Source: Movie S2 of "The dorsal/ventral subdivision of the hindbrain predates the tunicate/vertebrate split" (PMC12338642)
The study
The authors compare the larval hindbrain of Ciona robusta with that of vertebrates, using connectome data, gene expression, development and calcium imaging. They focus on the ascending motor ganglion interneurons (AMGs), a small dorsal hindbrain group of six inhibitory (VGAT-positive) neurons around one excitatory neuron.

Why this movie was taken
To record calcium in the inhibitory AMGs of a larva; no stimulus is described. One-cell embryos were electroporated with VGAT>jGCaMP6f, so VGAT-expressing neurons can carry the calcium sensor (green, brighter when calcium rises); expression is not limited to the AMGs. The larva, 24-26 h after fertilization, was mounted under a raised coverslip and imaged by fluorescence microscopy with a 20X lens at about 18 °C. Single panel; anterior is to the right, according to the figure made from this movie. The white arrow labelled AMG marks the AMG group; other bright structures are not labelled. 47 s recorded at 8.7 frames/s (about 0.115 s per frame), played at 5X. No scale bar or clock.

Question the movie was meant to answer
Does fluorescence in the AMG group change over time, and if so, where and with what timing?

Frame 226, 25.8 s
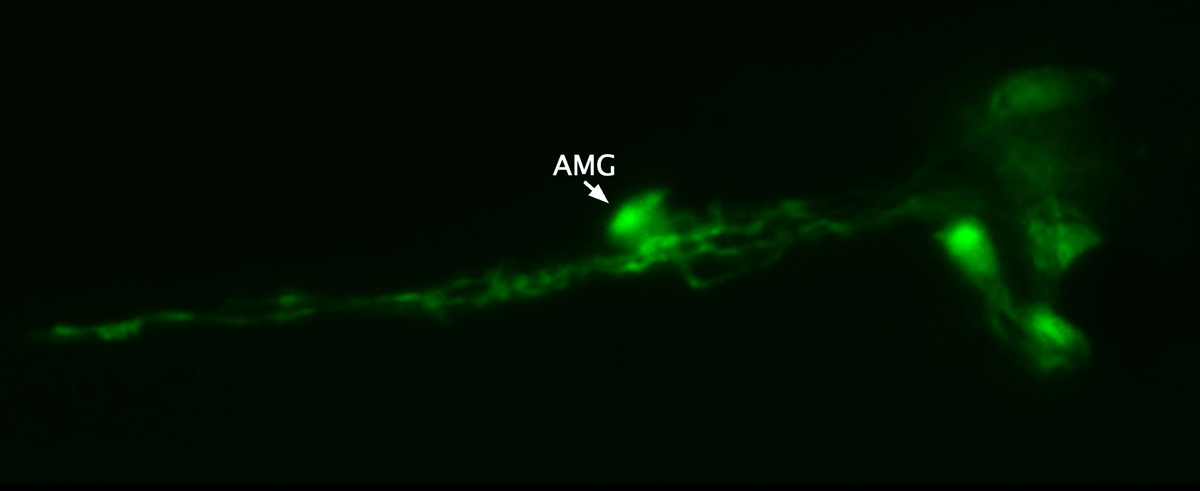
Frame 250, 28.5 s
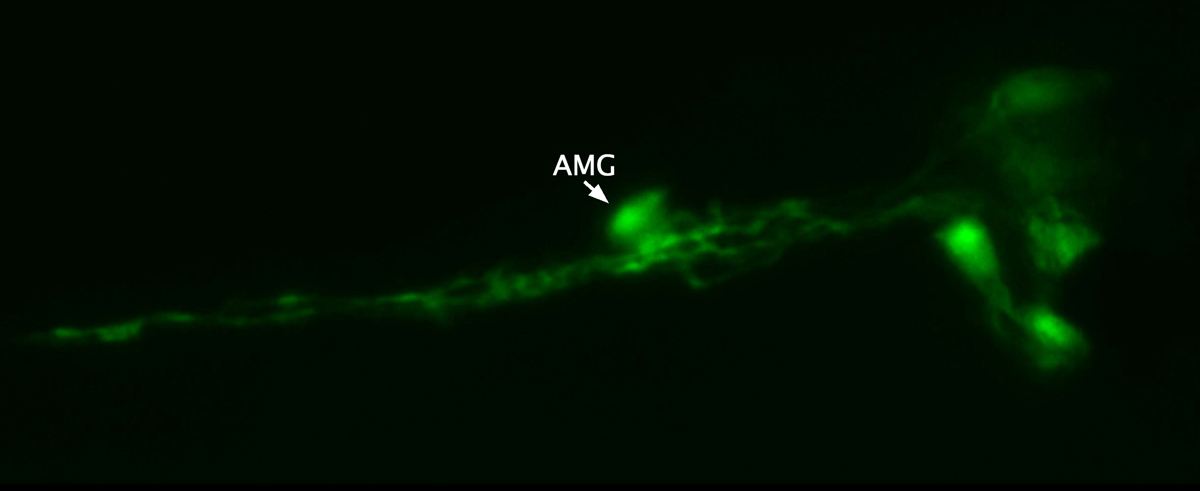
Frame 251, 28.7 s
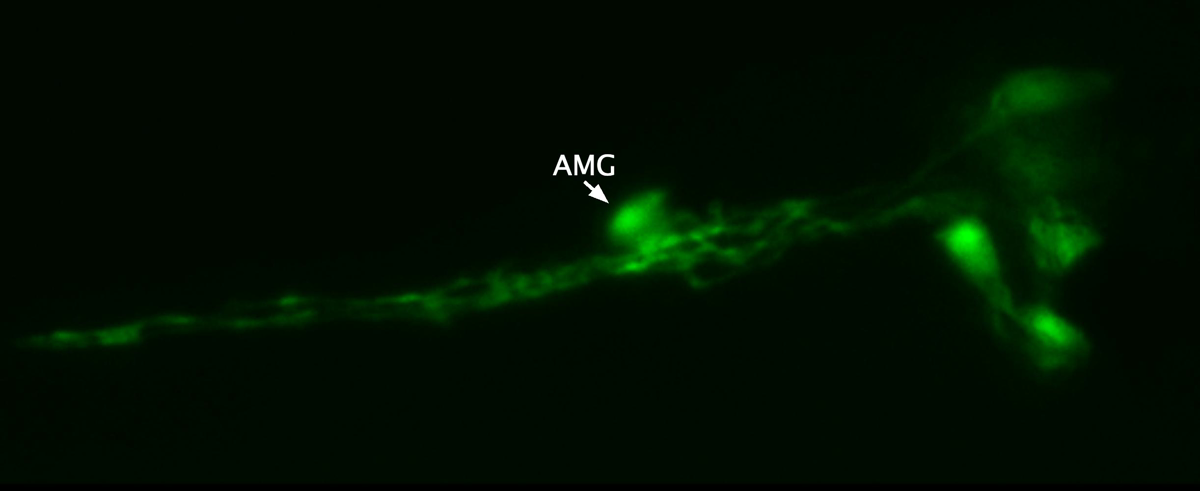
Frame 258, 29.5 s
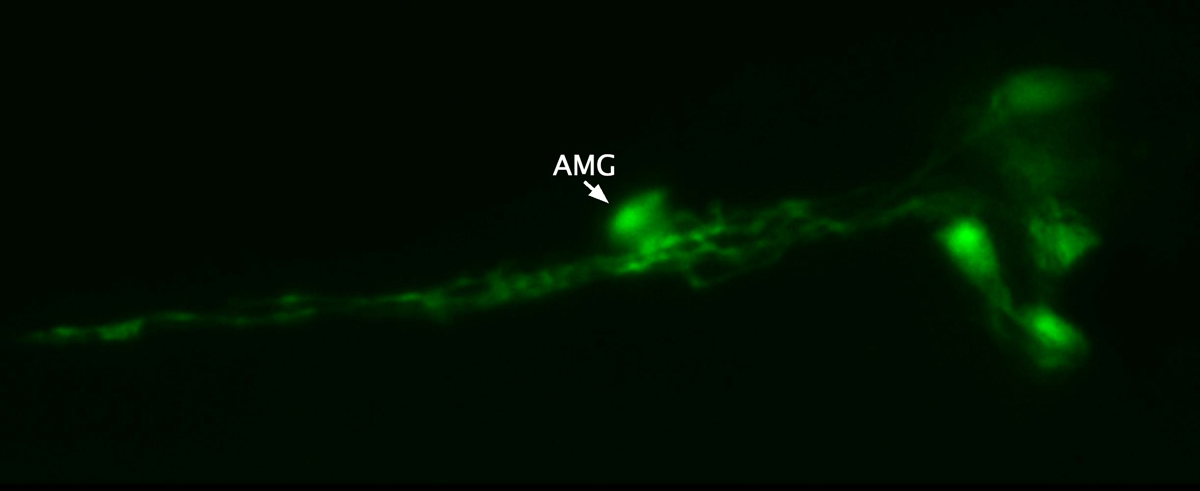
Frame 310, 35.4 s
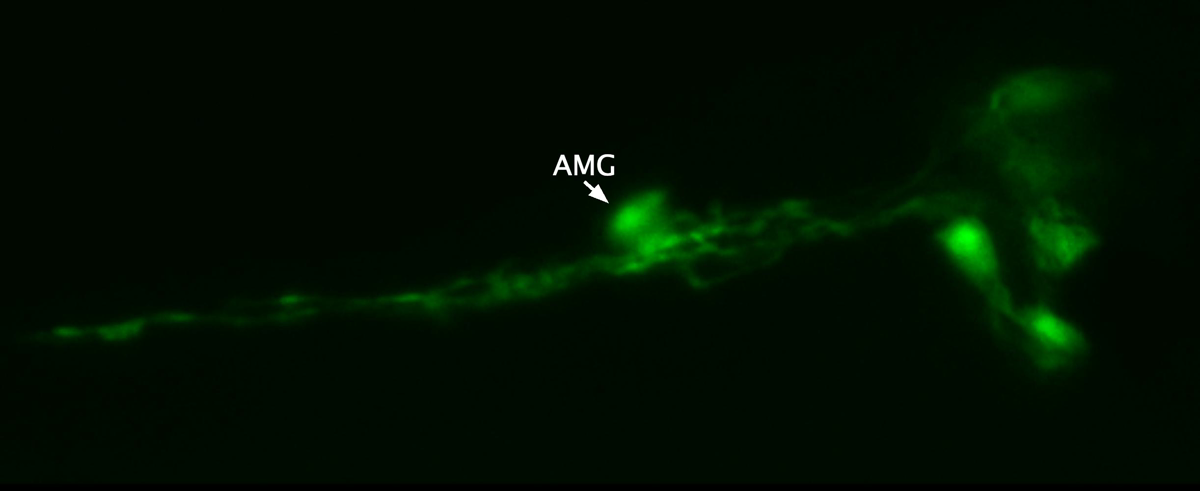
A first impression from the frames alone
A different VGAT neuron with a brain-to-tail axon fires once while the AMGs are silent, with a small tail shift. Seen: a slight gain at 28.5 s becomes a clear rise at 28.7 s, peaking near 28.8 s. The dorsal brain body gains about 13%, and the strand beneath the AMG base about 40%, with a similar gain far back in the tail. All fall together over roughly 0.7-0.9 s. The anterior AMG soma and the AMG route do not join. The tail shifts slightly at the same time and largely returns within a frame or two, well before the calcium falls. Known: VGAT-expressing eminens cells form a dorsal cap on the brain vesicle and are peripheral relays (PMC11419600, PMC6499539). Inference: this is probably an eminens cell sending descending inhibition, and its firing may be linked to a small motor event. The background mentions only AMG activity. One event cannot show whether firing preceded the movement, followed it, or was partly produced by it through focus.

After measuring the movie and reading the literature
Unlabelled inhibitory brain neuron fires once
In one recording of one sea squirt larva, made to show a group of hindbrain neurons, a different inhibitory brain cell, probably an eminens neuron, lights up once along a fibre running far into the tail while the labelled group stays quiet; a small tail flick falls in the same tenths of a second, but a link is untested.

First, what cannot be tested: this is one event in one larva, without a single-cell label, a calcium-insensitive marker or a motor recording. The only other movie has no calcium signal.

The event itself is real. At 28.5-28.8 s a smooth elongated body in the dorsal cap of the brain vesicle lights up together with a process that leaves it posteriorly, passes under the AMG group and continues as a beaded strand to the tail edge of the field. The gain is 28% in the body, 40% under the AMGs and 68-104% in the tail, decaying over 0.4-0.6 s. AMG soma and route do not join. The event's own map is found once in the recording, at 46 MAD; the same test recovers nine AMG events. Two corrections to the first reader: the body gain was understated, and the cap also flickers at AMG spikes, though as a thin AMG branch along its edge rather than the body. One measurement cuts the other way: at the largest AMG events the tail strand region also rises weakly, so slight co-activity or scatter then is not excluded.

The tail shifts by about 2 px in frame 251. It cannot be the source of the signal, which outlasts it. It ranks first of 411 frames, but the estimate is partly inflated by brightening, and 14 other excursions of 1.66-2.5 px occur without firing. So 1 of 1 firing has a flick, but flicks do not imply firing. Calcium is detectable in four of seven regions one frame before the shift, at 0.115 s per frame; driving, accompanying, shared input and coincidence all remain open.

Identity is inferred. VGAT marks the eminens cells as the dorsal cap, and the source reconstruction gives them this place and a backward process. Eminens is the best name at about 75%. Tail extent of eminens axons was not found in open text. A tail neuron coupled to a dorsal cell, or another dorsal relay neuron, remains possible. Inhibition is inferred from the driver, not observed.

The paper does not report this. Its measurements are limited to AMG regions, Fig. 6 and all of Fig. S1 plot AMGs, and eminens cells appear as anatomical targets. Ten searches of open papers found no eminens recording; the authors' earlier calcium paper could not be read. What is left as new is one firing of one probable eminens cell. The unpublished originals of the five larvae would be the quickest test.

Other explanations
1) Movement or focus brightening: the shift is gone by 252 while the signal is at maximum and decays over 0.4-0.6 s; neighbouring strands and AMG do not brighten; similar tail excursions give no event. About 2%. No calcium-insensitive marker exists here.
2) AMG activity spreading into descending fibres: AMG soma and route flat at the event; map differs from AMG events. Against my reading: at the largest AMG events the tail strand region also rose weakly (derivative peaks at frames 7 and 42, smaller visible rise at 148-150), so weak co-activity or scattered light at AMG spikes is not excluded; the template test puts it below 6 MAD, about 0.13 of the event. About 2% for the event itself.
3) Two cells, e.g. a VGAT+ bipolar tail neuron or other ascending axon plus a dorsal cell: the axon peaks a frame before the body. Against: unbroken strand to the body; slower somatic calcium is expected. About 10%.
4) Another VGAT+ dorsal relay neuron: 20X widefield cannot exclude it. About 15%.
5) Flick coincidental, or flick and firing share an unseen input (touch, motor command). Open; about half together.

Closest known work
Nearest: PMC12338642 (source, opened): same movie, AMG spiking and AMG-to-eminens wiring; what is left as new is one firing of a non-AMG dorsal-cap cell with a tail-reaching axon. PMC6499539 (opened): eminens VGAT+ and PNS relay; no eminens recording in passages read. PMC11419600 (opened): dorsal VGAT cap = eminens; no activity in passages read. PMC5140270 (connectome, opened): eminens listed as a class; passages returned give neither tail projection nor activity. PMC9880257 (opened): calcium in MN2 motor neurons with tail beating; different cells. PMC7596717 (opened): calcium in gnrh2 cells, which are VIAAT-negative. PMC8450388 (opened): review, no eminens passage returned. Source ref. 12 (earlier Ciona GCaMP work) was not found in open PMC and not read. PMC2822779: search hit only, not opened.

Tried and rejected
Further firings of the same neuron: none above 6 MAD; the method recovers AMG events. The raw dorsal-body trace rises at AMG spikes; maps attribute this to an AMG branch on the cap edge. Conduction direction: axon leads body, but slower somatic calcium confounds it; no direction claimed. AMG reaction after the event: within about 1.5% of an extrapolated line for about 2.5 s, then drift from the linear fit; no clear effect. Whole-tail registration and edges hop between strands late in the movie, so a gradient fit was added. Tail shift as a unique event: rejected, since other excursions of similar size occur without firing.

